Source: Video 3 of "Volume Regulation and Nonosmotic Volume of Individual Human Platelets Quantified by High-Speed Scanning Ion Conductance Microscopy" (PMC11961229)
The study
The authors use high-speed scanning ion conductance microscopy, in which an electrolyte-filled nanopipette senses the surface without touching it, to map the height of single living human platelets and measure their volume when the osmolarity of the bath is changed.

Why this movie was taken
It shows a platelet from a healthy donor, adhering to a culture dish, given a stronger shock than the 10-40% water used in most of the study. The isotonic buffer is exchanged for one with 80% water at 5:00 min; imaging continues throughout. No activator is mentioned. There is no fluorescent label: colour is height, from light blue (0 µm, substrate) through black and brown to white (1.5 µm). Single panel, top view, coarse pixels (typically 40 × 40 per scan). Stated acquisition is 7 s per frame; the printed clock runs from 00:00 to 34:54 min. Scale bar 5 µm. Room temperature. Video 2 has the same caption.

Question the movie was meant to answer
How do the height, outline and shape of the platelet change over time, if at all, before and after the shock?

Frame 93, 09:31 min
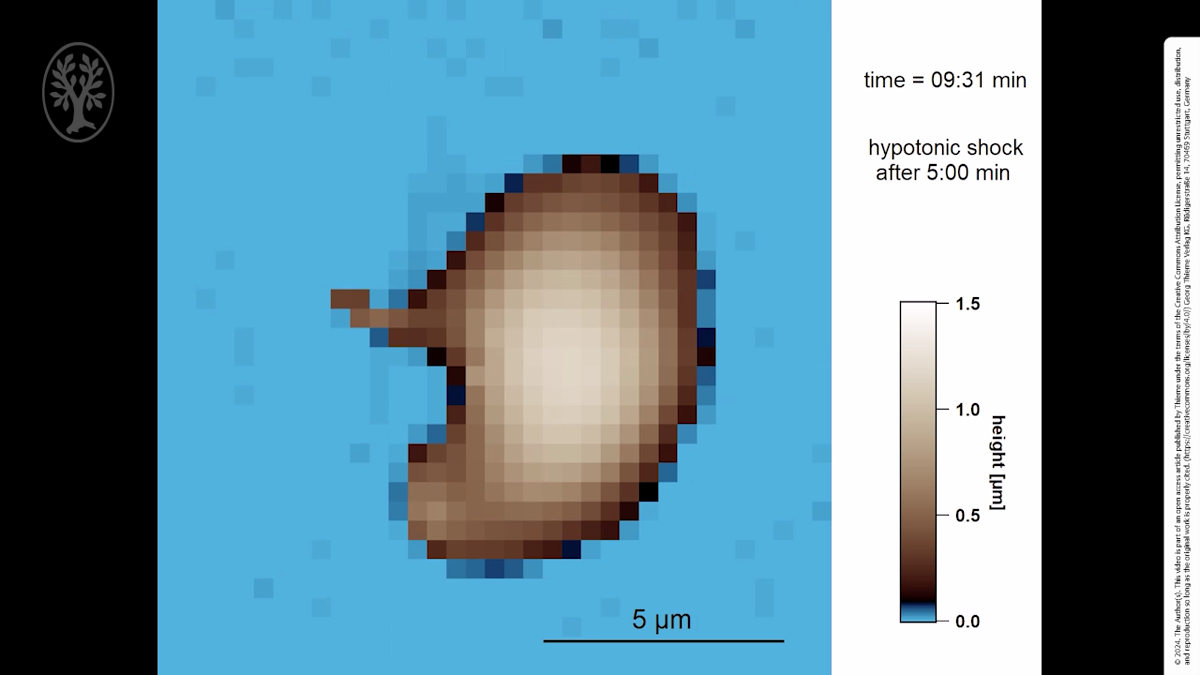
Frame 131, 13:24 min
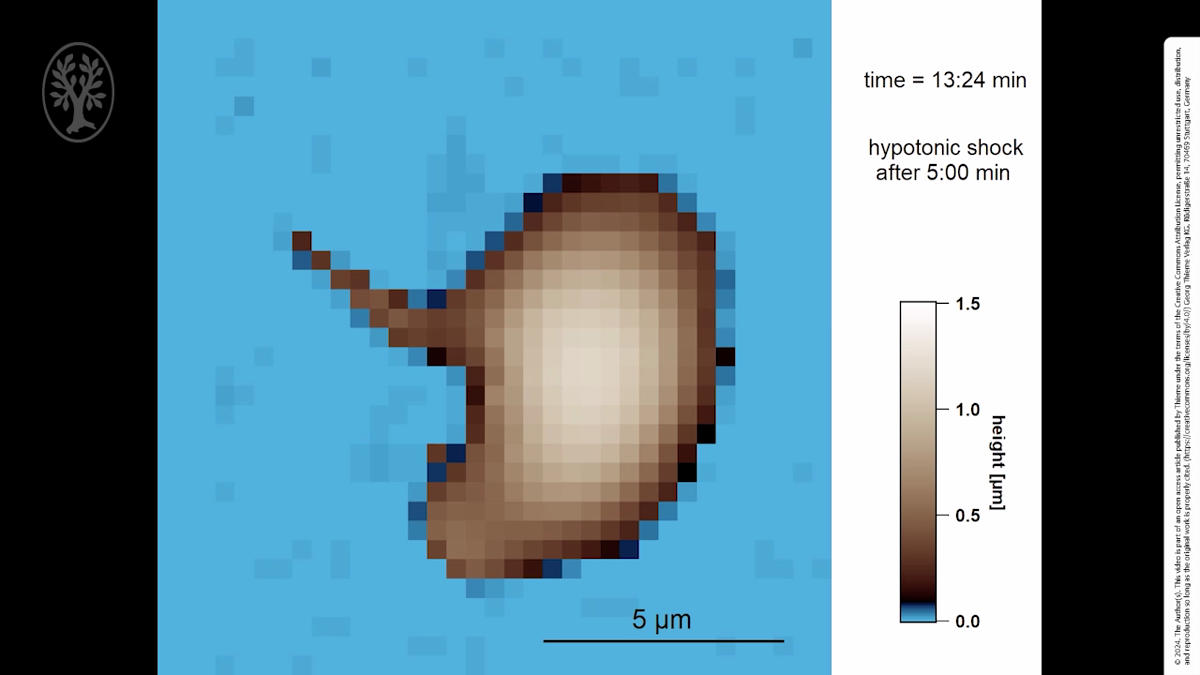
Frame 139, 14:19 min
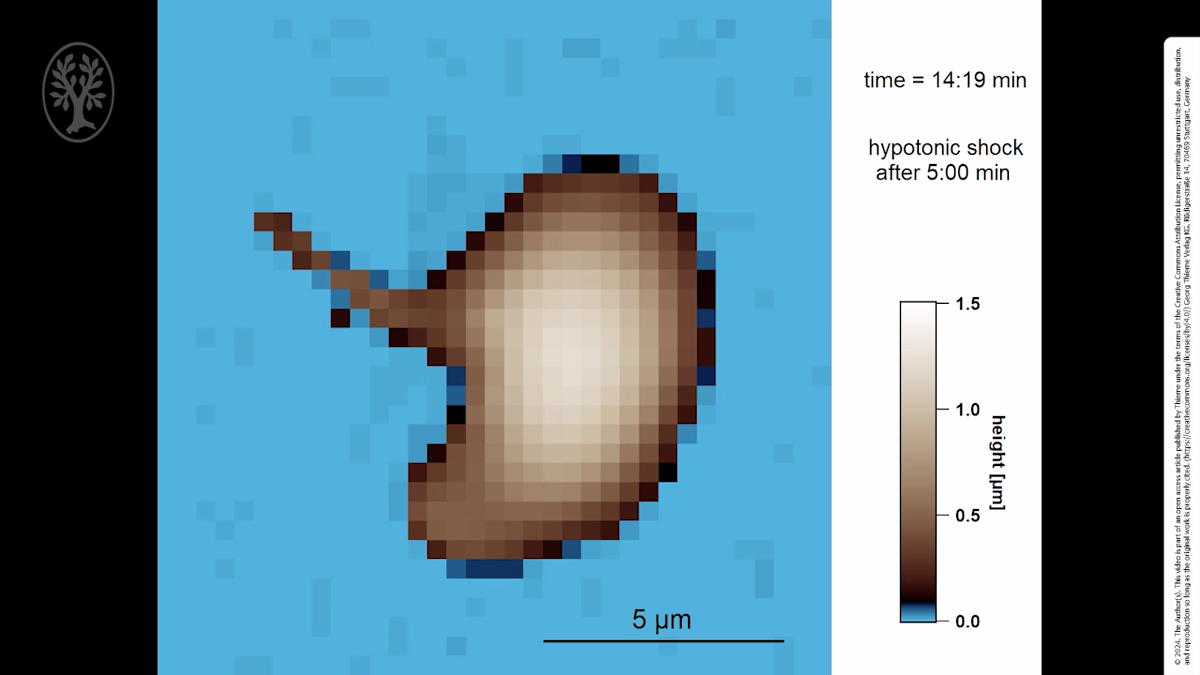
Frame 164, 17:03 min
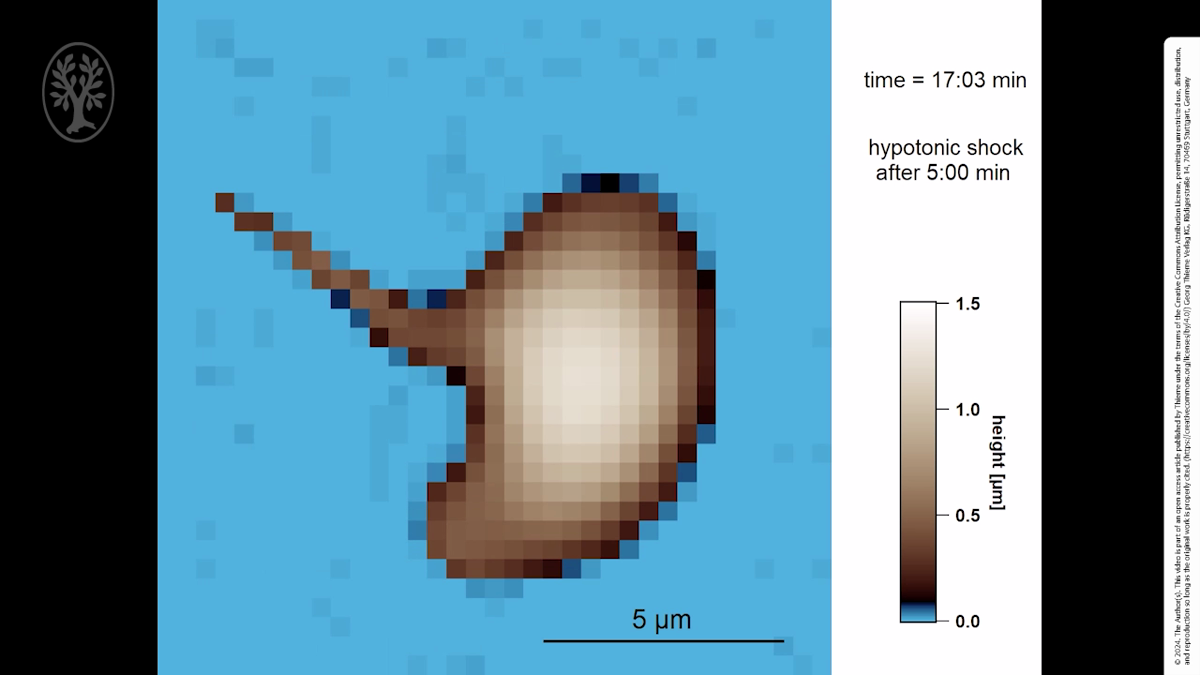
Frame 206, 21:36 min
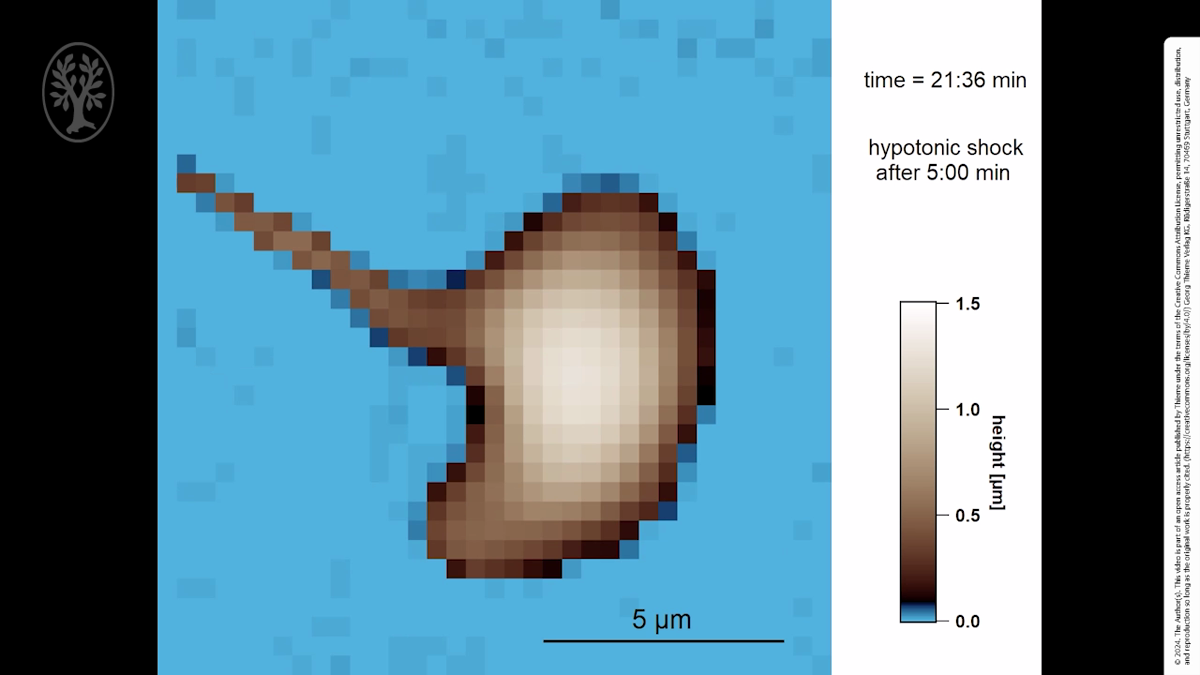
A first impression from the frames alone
A long, straight process grows after swelling, through the volume plateau. Frames: the process appears by 07:23, as the dome begins to fall, and reaches about 5 µm by 21:36 while body volume is flat from 09:31. Inference: growth at constant volume argues against simple pressure-driven extrusion and fits actin or microtubule assembly triggered by the shock, for example through calcium entry or dilution-induced activation. Its small volume cannot account for the water lost early. A pre-existing fibre gradually lifting into detectable height remains possible, especially as my earlier notes on a second 80%-water platelet describe processes rising from threads present beforehand.

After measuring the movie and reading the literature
Swollen platelet slowly extends a long thin arm
After a strong water shock, two of two filmed human platelets slowly grew long thin arms while their total volume changed little for about ten minutes; the authors already show these arms and call them filopodia, and what drives them was not tested.

What is missing comes first. There is no unshocked movie of this length, no cytoskeletal label, calcium reading or inhibitor at 80% water. The cause of the growth therefore cannot be decided here.

The growth itself is real. In this one platelet the tip sits about 2.2 µm from a fixed base before the shock, then advances at about 0.37 µm/min, reaching 6.55 µm at 21:36 before leaving the field. The lobe begins to thicken near peak volume, about 06:22-06:43. Processes grow in 2 of 2 platelets at 80% water and 0 of 1 at 40%.

An old fibre lifting into view is unlikely here. In the mean of twelve pre-shock scans the later path is at the decoding floor, though the same decoding finds a 20-37 nm stub on this platelet and 14-90 nm threads in Video 2. The process leaves the stub's line and swings over clean dish. A fibre below detection, or displaced, is not excluded, and Video 2's processes do start from threads.

The reader's main inference fails. Total volume is flat from 09:31 to 21:36, but body volume falls about 0.10 fL/min while the process region gains the same. Extrusion would conserve total volume, so a flat total cannot argue against pressure. The reader is right that the process, about 0.4 fL, cannot explain the early loss of about 7.7 fL.

Nor is simple transfer proved. Much of the opposite change is shared trend: detrended correlation is about -0.55, and -0.30 with an edge-following boundary. After 24.5 min the body loses 0.30 fL/min while the visible process gains 0.03. Growth outside the field would probably hold only 0.06-0.14 fL/min, so the body also shrinks for another reason. In Video 2 the exchange is tight from 8.9 to 15 min (detrended r -0.90 to -0.95) and absent afterwards (all). The method also counts space under overhangs.

Slow, steady, straight growth suggests a cytoskeletal core; shaft thickening suggests inflow. Both are inferences.

The event is already in the source paper: captions and text call it filopodium formation, a possible sign of apoptosis, and Supplementary Fig. S3G shows this platelet. Fig. 4 does not plot 80%. The nearest other opened work saw drug-induced filopodia in spread platelets and water-linked filopodia in other cells. What remains new is modest: a growth rate, a pre-shock path check, and body and process volumes from two platelets.

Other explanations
1. Old full-length fibre lifting into view: about 10%. For: Video 2's processes begin from threads seen beforehand, and a stub existed here. Against: path at floor while 14-90 nm threads are detected in Video 2; different angle; progressive tip. A fibre below about 15 nm, or one swinging in, is not excluded.
2. Pure pressure-driven extrusion: about 15%. The reader's argument against it fails, because extrusion conserves total volume. Against: growth lasts long after peak swelling, slow and straight.
3. Actin or microtubule assembly started by calcium or dilution: about 40% as main driver. Fits rate and straightness; untested.
4. Body contraction or retraction: body area 40.7 to 37.2 µm² by 21:36 and 33.7 at the end. It may supply volume; not a retraction fibre, since the tip moves outward over bare dish.
5. Spontaneous late filopodium: disfavoured by five still pre-shock minutes and the 40% movie, but with n = 2 and no unshocked movie it is not excluded.
6. Drift or scan artefact: one-pixel shifts occur, tip moves about 10 columns; rejected.

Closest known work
PMC11961229 (source, opened; nearest): same platelet and event, named filopodium. Left as new: growth rate, pre-shock path check, and separate body and process volumes.
PMC5500533 (opened): same method on spread platelets; unstimulated ones stop changing after about 20 min; ciliobrevin D occasionally gives rapid filopodia, 'possibly a sign' of apoptosis. Different trigger, no swelling.
PMC3616121 (opened): aquaporin-9 water entry gives filopodia that precede actin, and dilution gives bleb-like protrusions on filopodia. Same idea of water-assisted protrusion; other cells, fast small blebs.
PMC7472438 (opened): a putative aquaporin blocker reduces agonist-evoked platelet filopodia. Same cell; agonist needed.
PMC13385270 (abstract only): platelet tethers under flow; different force.

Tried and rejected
Two early scripts failed (memory; array shape); redone in checks. Old-fibre test with offset control lines: nothing above floor on the path, stub detected, Video 2 threads detected.
The exact-transfer claim in my first version was weakened by a check. Cuts at columns 9, 11 and 13 give process slopes 0.081, 0.093 and 0.104 fL/min, so the slope is robust; but detrended r falls to -0.30 with an edge-following cut, and at column 9 before 15 min it is -0.10. In Video 2 detrended r is -0.90 to -0.95 from 8.9 to 15 min, then -0.02 to +0.27 from 15 to 21 min; total rises 0.11 then falls 0.10 fL/min, so it is level only on average. A pre-shock control in Video 2 gives r -0.63 at one cut, so boundary jitter alone can produce opposite changes.
All ten literature searches used; none found slow process growth in platelets after hypotonic shock alone.

